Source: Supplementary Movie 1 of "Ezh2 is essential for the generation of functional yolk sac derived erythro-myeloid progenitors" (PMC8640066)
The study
The authors ask what the epigenetic regulator Ezh2 does in blood formation in the mouse yolk sac. They delete it in endothelial cells (Tie2-Cre) or in emerging blood cells (Vav-iCre) and examine erythro-myeloid progenitors (EMPs), identified by the surface markers KIT, CD41 and CD16/32.

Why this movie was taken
It is the wild-type (WT) recording, to be compared with a matching film of Tie2-Ezh2-knockout EMPs. EMPs were sorted by flow cytometry from yolk sacs at embryonic day 10.5 and plated, hundreds of cells per well, in 24- or 96-well plates on an IncuCyte Zoom imager. Single panel, greyscale images with no fluorescent marker mentioned. The printed clock runs from day 0, 0:00 to day 7, 2:30; the frame interval is not stated. Field 1.70 x 1.27 mm; scale bar 300 µm. The exact culture medium for these cells is not stated.

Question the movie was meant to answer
How do sorted wild-type EMPs behave in culture over about a week, in number, shape and arrangement?

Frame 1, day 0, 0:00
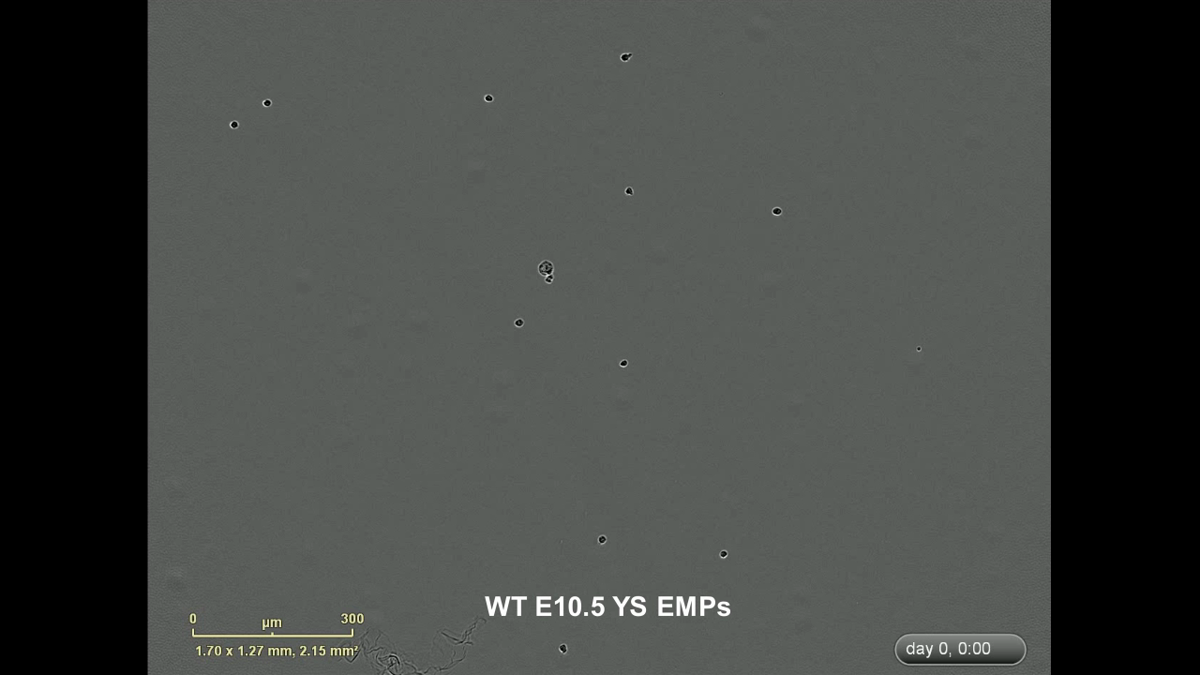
Erythro-myeloid progenitors are the yolk sac's transient blood-forming cells. In the mouse embryo they bud from haemogenic endothelium, and from other work they are known to seed the fetal liver and supply red cells, megakaryocytes, macrophages, mast cells and granulocytes before stem-cell-derived blood takes over. KIT, one of their sorting markers, is the receptor for stem cell factor, which normally supports their survival and division. Ezh2 is the enzyme of PRC2 that methylates histone H3 at lysine 27, keeping genes silent. These wild-type cells, with Ezh2 intact, set the baseline for how far such progenitors multiply and what they turn into once they have lost their endothelial niche and must rely on the medium.

At plating, the progenitors are mostly solitary and unspread: about a dozen small, round cells, roughly 10–15 µm across, lie scattered over the field, with no colonies and wide stretches of empty substrate, including the whole enlarged region. That is expected of haematopoietic cells just dissociated and sorted. One larger, granular body with a small neighbour may be a clump or a bigger, more mature cell; the image cannot say which. Without fluorescent markers, identity rests on the sort, and later fates must be inferred from shape and number.

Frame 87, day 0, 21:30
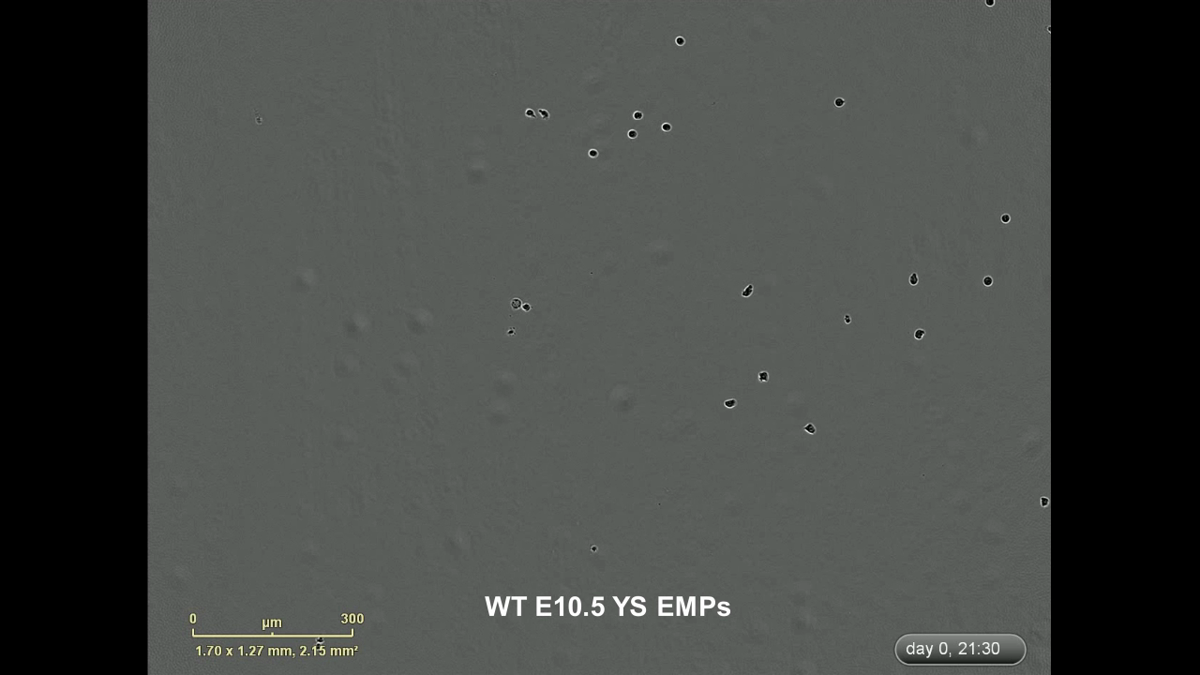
The progenitors have survived sorting and appear to be entering proliferation after a lag. The field holds roughly ten to fourteen cells through the first half-day, then about twenty well-formed ones by 21:30, most of the gain coming after about 14 h. Close pairs near the top at 18 h, followed by a loose group of separate cells there, fit division and dispersal of daughters. Cells also cross the field edges, so immigration probably adds to the count. The delay probably reflects recovery from sorting and cell-cycle re-entry under cytokine signalling.

Many cells relocate by hundreds of micrometres and some become elongated or angular, suggesting active crawling, though medium currents may help move them. None spreads flat.

A few small, shrunken cells stay almost in place, probably dying. The large granular body also shrinks without producing a colony, making a degenerating cell or clump more likely than a healthy mature cell.

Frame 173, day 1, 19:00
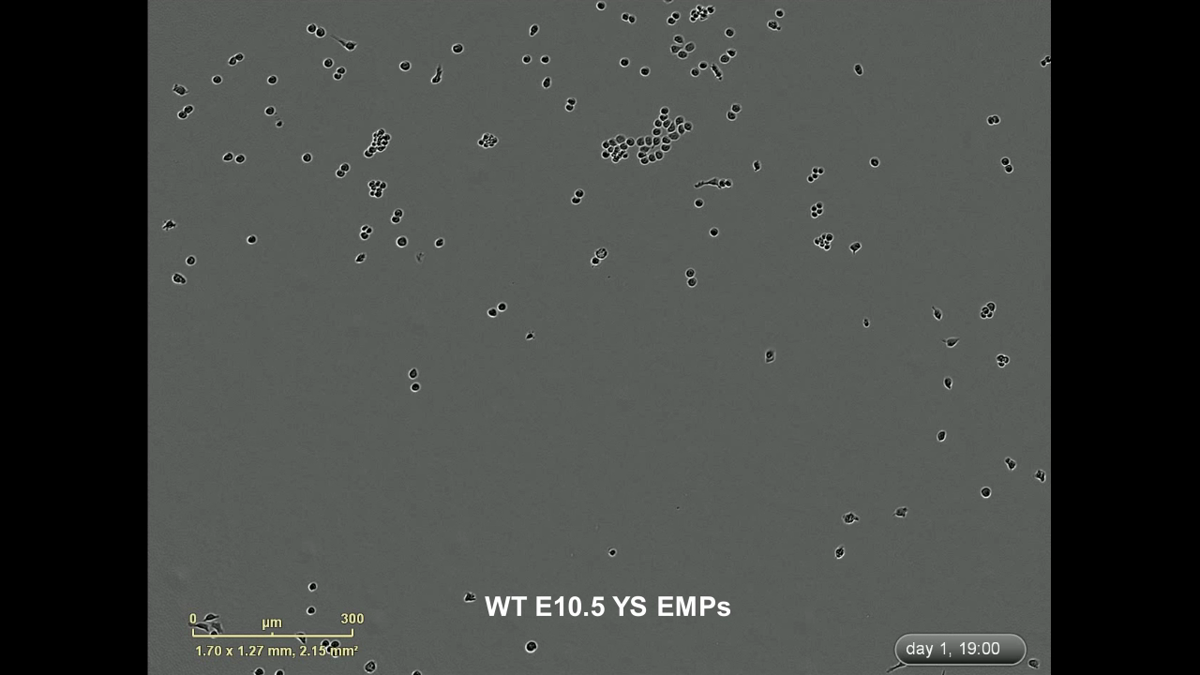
The progenitors have moved from lag into rapid, partly synchronous division, rising from about twenty cells to roughly 140, with most of the gain after 8:00 on day 1. In the loose group near the top, four cells divide between about 0:00 and 1:30 into pairs, and seven that remain together divide again within about two hours, between 7:00 and 9:00, giving fourteen. Neighbouring single cells also split into pairs around 8:00-8:30. The cycle is therefore about 7 h, much shorter than the roughly 16 h estimated for fetal-liver erythroid colony-forming cells (PMC2943437). A small clump also joins this group around 12:00-13:30, so its later growth to about forty by 19:00 is not division alone. Cells also appear abruptly near the upper left between 8:00 and 12:00, so immigration contributes to the field total.

Daughters now stay together as pairs, quartets and packed colonies, whereas the earlier groups dispersed. Some compact colonies contain noticeably small cells, perhaps because division outpaces growth, as in erythroid maturation.

Other cells remain solitary and become angular or tailed, and a few near the lower left spread. These may be myeloid cells, making lineage divergence plausible but unproven. The granular body persists without forming a colony.

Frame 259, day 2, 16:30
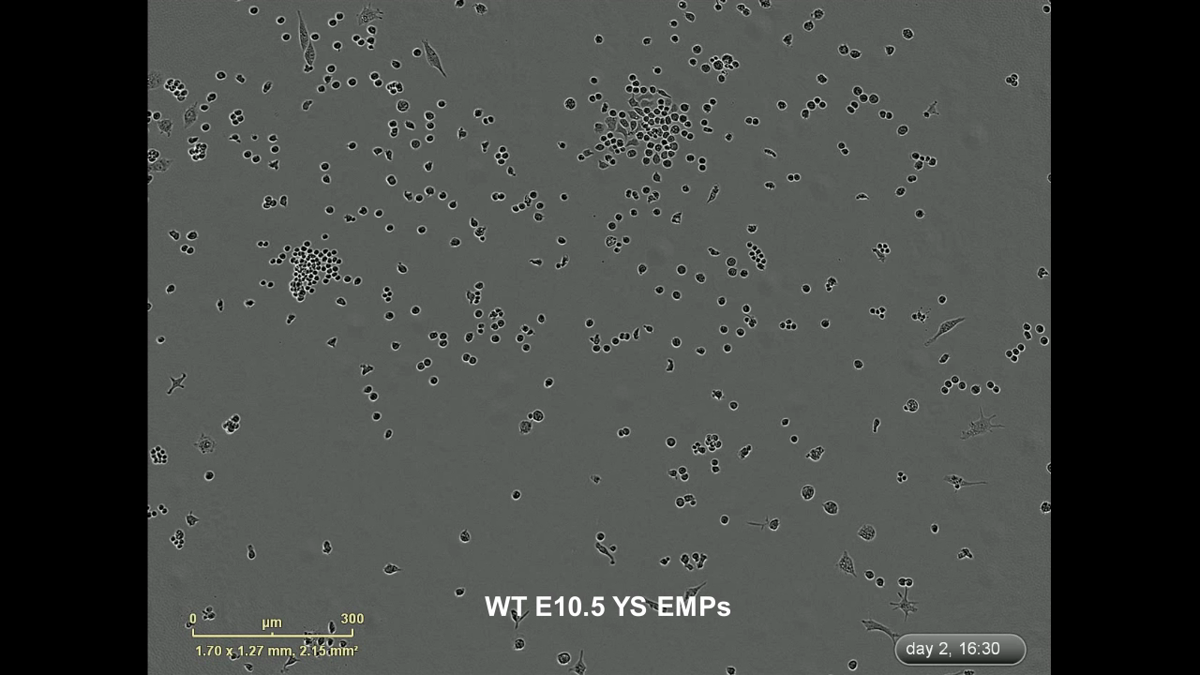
The progenitor population is still expanding while its members become more diverse. The field rises from roughly 140 cells to about 450, implying an apparent doubling time of about half a day. The upper colony only roughly doubles, so the earlier cycle of about 7 h was not sustained there; some daughters probably leave, hiding part of its growth.

Anchorage and cohesion differ between colonies. The upper colony holds its place, whereas the packed left colony of small cells drifts roughly 200 µm as a unit and joins a neighbour between 9:00 and 13:00, so fusion as well as division enlarges it. A smaller central colony loosens, and single cells fill the formerly empty middle, although drift from elsewhere may contribute.

Adherent cells, few before, now recur as long spindles and star-shaped cells with processes. From about 9:00, flat cells also appear beneath and beside the round cells of the upper colony. These are probably maturing macrophages, though stromal contaminants are possible. Large, round, granular cells are also more frequent; they could be macrophages, mast cells or megakaryocytes.

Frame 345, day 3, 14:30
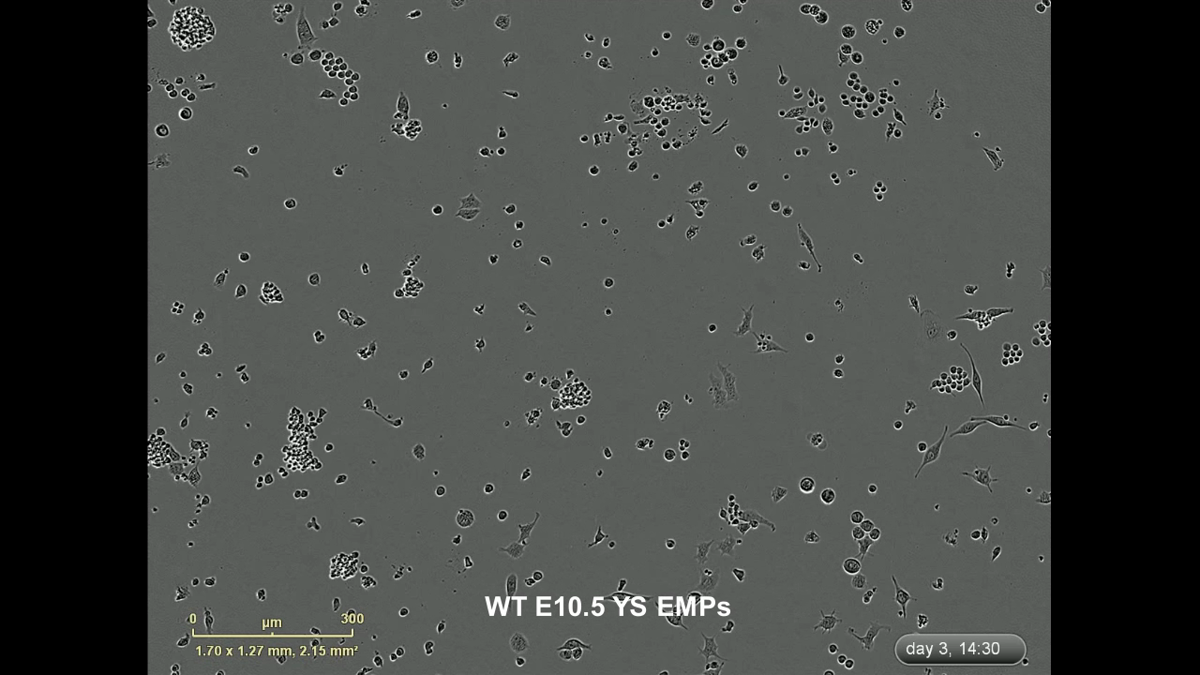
The progenitor culture turns from expansion to contraction and maturation. The field peaks at about 500 cells in the last hours of day 2, then loses about a fifth by 8:00 on day 3 and only holds steady until 14:30. Single round cells account for most of the loss, while adherent cells and tight clumps become more prominent. Slower division, death, adhesion and drift out of the field could all contribute.

The left colony shifts and loosens by 20:00 into scattered small cells, then can no longer be followed, showing that it was weakly anchored. Later compact clumps also relocate, so their growth could include merging. The upper colony, lying over flat cells, holds its place but loosens from about 7:00; by 14:30 it is a ragged remnant among tiny bodies. Dispersal plus apoptosis is likely; expelled erythroid nuclei or platelet-like fragments remain possible.

More star-shaped and spread cells fit macrophage maturation, and they could clear dying neighbours, though no engulfment is resolved. Long spindles near the right edge touch end to end, keeping a stromal identity possible. Round cells about 25-30 µm wide fit megakaryocytes by size, without proving it.

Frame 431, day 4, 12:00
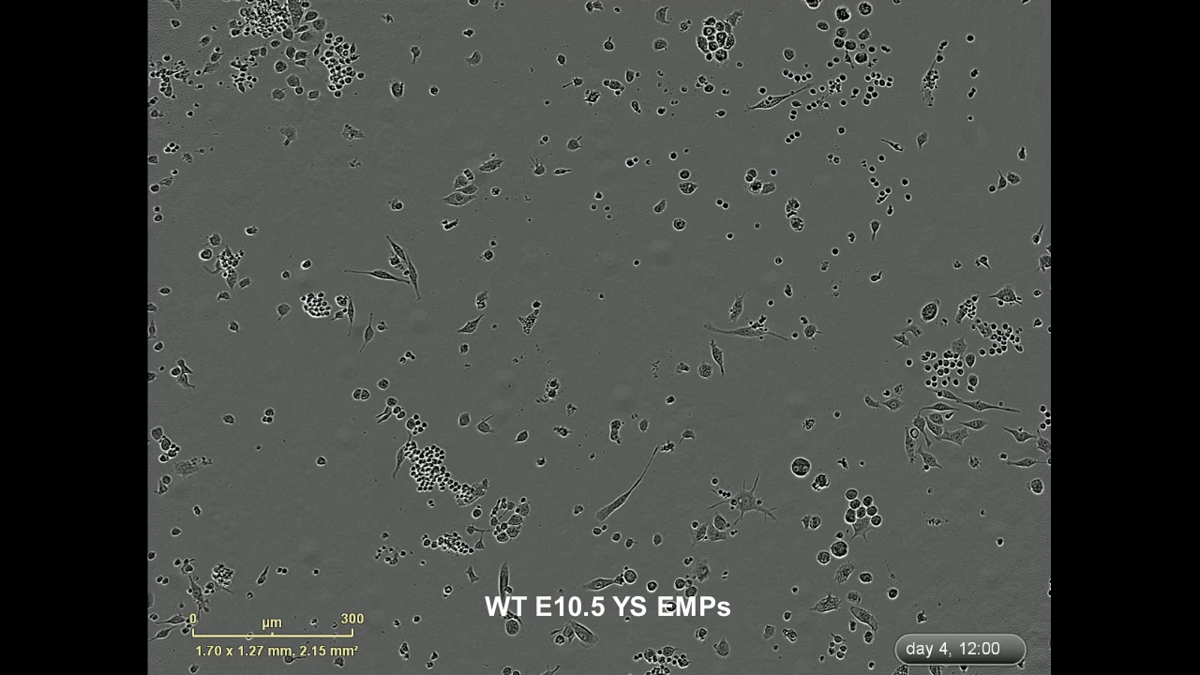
The wild-type progenitors are recovering in number while some lineages mature. The field total rises by roughly a quarter, to about 500 cells, mostly on day 4. The central clump of small cells enlarges while drifting about 300 µm, then from about 8:30 on day 4 lengthens beside spindle and spread cells. Its small, tightly packed cells still fit erythroid precursors. The contact recalls macrophage-erythroblast islands, but may only reflect trapping by adherent cells.

Near the right edge a few spindles become a patch of roughly fifteen spindle and polygonal cells, mostly by 8:30, as the round colonies beside them loosen. Division, settling or crawling could supply them. Macrophage maturation remains likely, but stromal cells cannot be excluded.

Large round cells part ways. Groups at the top and lower right enlarge, the latter from about four to eight cells seated on a star-shaped cell, fitting division or aggregation. Beside them, one solitary cell instead grows from about 28 to 38 µm without dividing, and from about 2:30 shows two round, nucleus-like bodies. Growth without division fits a megakaryocyte becoming polyploid; a binucleate macrophage is possible.

The upper colony's last compact clump stays until about 0:00 on day 4, is displaced by 1:00 and then disappears, so it ends at least partly by detachment.

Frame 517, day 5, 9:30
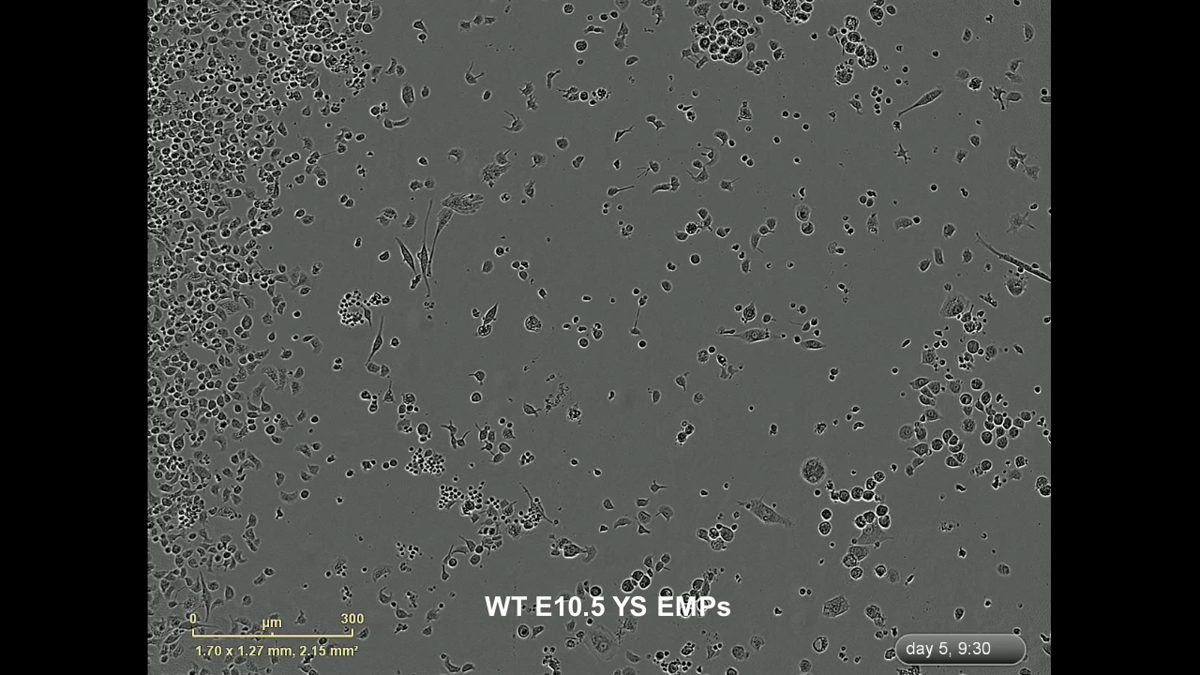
Wild-type progenitor descendants are expanding strongly again, now mainly as motile, larger cells, and the field total doubles to about a thousand. Crowds of rounded, angular and tailed cells appear along the left edge from about 19:30-22:30 on day 4; by 9:30 they form a dense band roughly 250 µm deep, while the upper-left colony merges into it. Because the band starts at the field edge, cells are probably crawling in from a large colony outside, with division adding more; settling or drift may contribute. The ragged, sparse front, advancing at about 20-25 µm/h, and the cells' varied shapes fit migrating macrophage-lineage cells, without proving it.

The central clump of small cells breaks into separate clusters after about 19:30, so these putative erythroid precursors are dispersing, maturing or dying rather than accumulating.

Clusters of large round cells enlarge at the top and lower right, favouring dividing myeloid or mast cells there, although aggregation could contribute. The solitary giant beside the lower-right cluster does the opposite, swelling from about 38 to 45 µm, still undivided and becoming granular, which keeps a megakaryocyte likely for that cell. Near the right edge, round cells accumulate over and among the polygonal cells, several of which remain spread, so the adherent layer persists beneath a growing round population.

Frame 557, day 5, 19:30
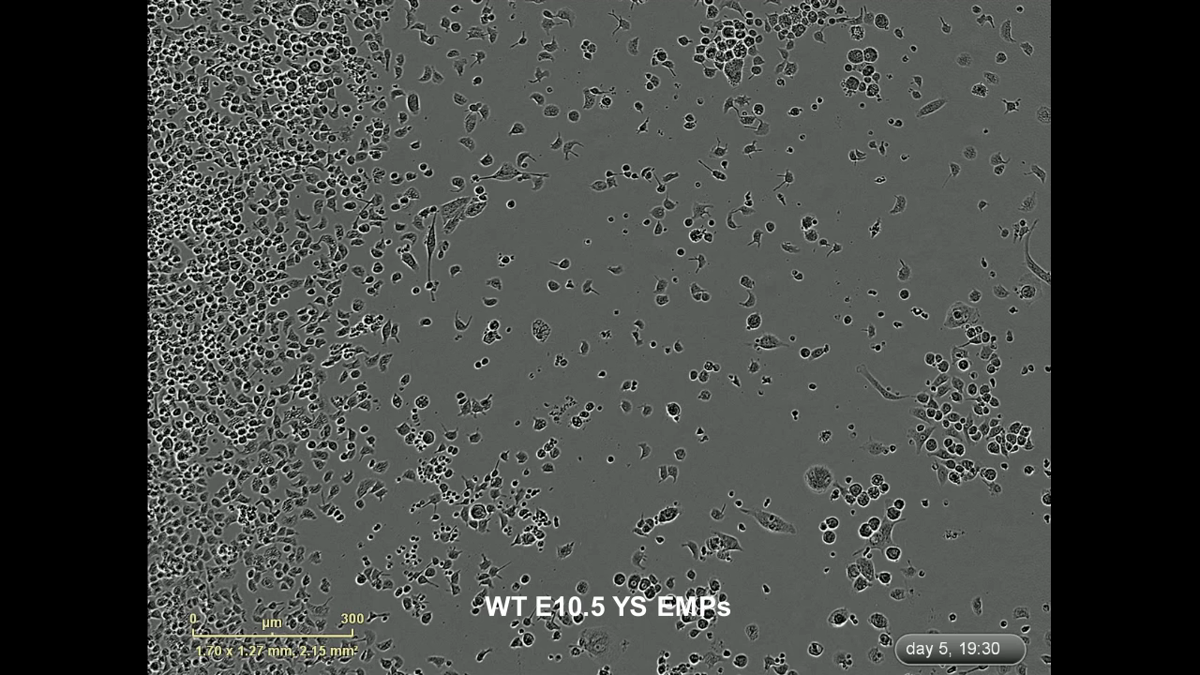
The motile wild-type descendants are advancing and filling in at the same time. Their front moves inward by roughly 150-175 µm in ten hours, slightly slower than before, while the region behind it becomes more crowded, with smaller, rounder cells near the field edge, where density reaches about 2,000-2,400 cells per mm². Crawling alone would thin that region, so division, continued immigration or both must resupply it. Cells at the front stay separate and angular or tailed, consistent with macrophage-lineage cells moving individually into open space.

The compact cluster of small, putative erythroid cells ahead of the front dwindles, mostly after about 14:30, and only a few remain once larger cells reach it. The lower clusters also loosen among angular cells. Dispersal, death or macrophage clearance could explain this; engulfment is not resolved.

Near the lower right, the solitary granular cell keeps enlarging slowly, to about 50 µm, without dividing or leaving its place beside smaller round cells. Its size and growth fit a megakaryocyte, though a giant macrophage remains possible. The spindle group near the front stays anchored as the motile cells reach it.

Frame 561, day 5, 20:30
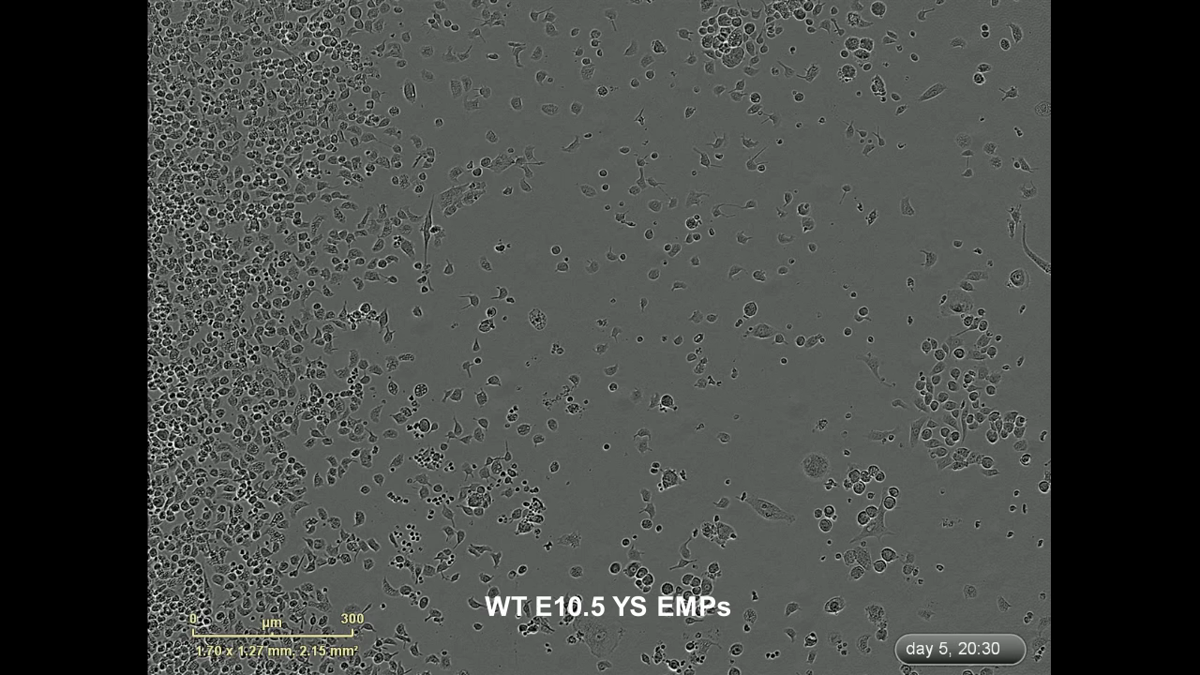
The motile wild-type descendants keep exploring individually, but one hour adds little net advance. Angular and tailed cells change shape and position at the front, and more gather around the anchored spindle group, while the band's overall limit barely shifts. This fits macrophage-like crawling, in which frequent turning makes much local movement yield slow collective progress. The band's cells look flatter, but contrast falls across the whole field, so this is not evidence of new spreading.

Beside the round-cell group near the right edge, a spindle of roughly 110 µm, its tail touching the group, lets go by 20:00 and shortens progressively to about 75-80 µm by 20:30. Tail release followed by contraction is ordinary crawling and suggests regulated adhesion, although lower contrast may hide its thinnest tips.

Several tight groups of small cells persist among the larger cells at the lower front, so contact with the motile cells does not bring immediate clearance. The giant granular cell remains undivided.

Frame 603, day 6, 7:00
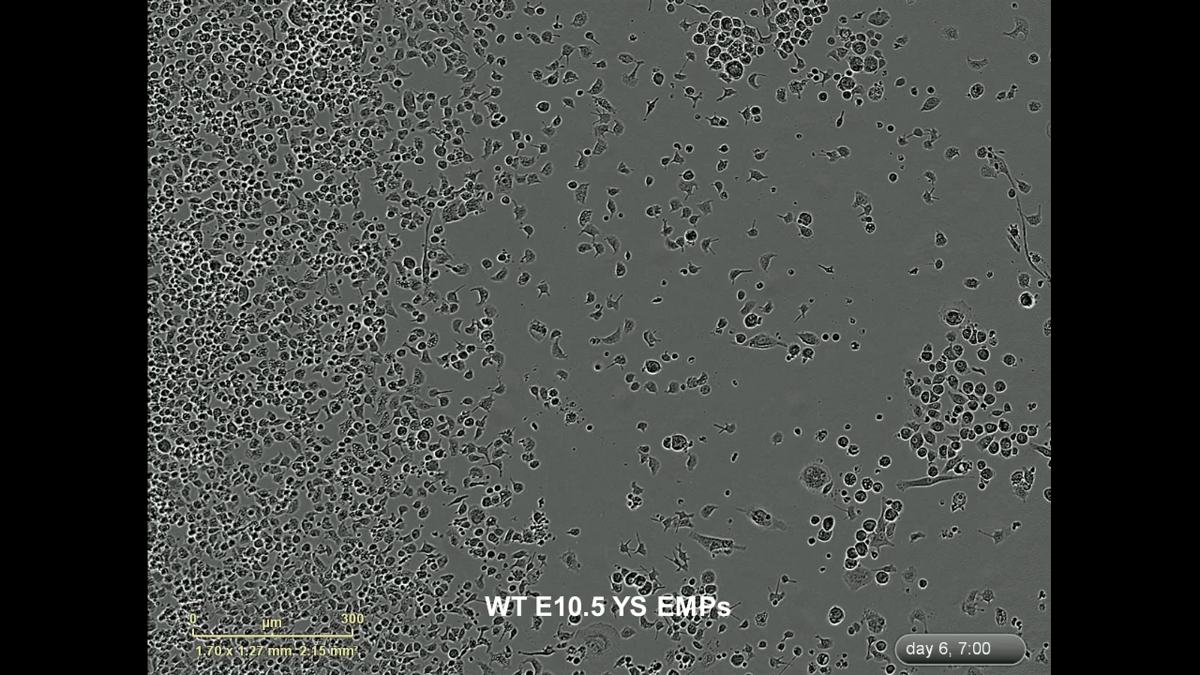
The motile wild-type descendants continue to expand, and supply still keeps pace with dispersal. Across the middle and lower field the crowded region moves inward by roughly 200 µm, about 20 µm/h, without thinning behind its front. That favours continued division or immigration alongside macrophage-like crawling. The anchored spindle group at the old front stays put as the band surrounds it.

Near the upper edge of the band, larger round cells build up a packed patch, clearest after about 3:30 on day 6, and the large-round-cell groups at the top also grow. This suggests proliferating myeloid or mast cells, although gathering could contribute.

The groups of small, putative erythroid cells at the lower front largely lose their outline after about 0:00, one compact group lasting until roughly 2:30. They took hours of contact to disappear, so dispersal, death or slow clearance all remain possible.

The giant granular cell, about 50 µm wide, still has not divided over another ten hours, consistent with, but not proof of, a megakaryocyte.

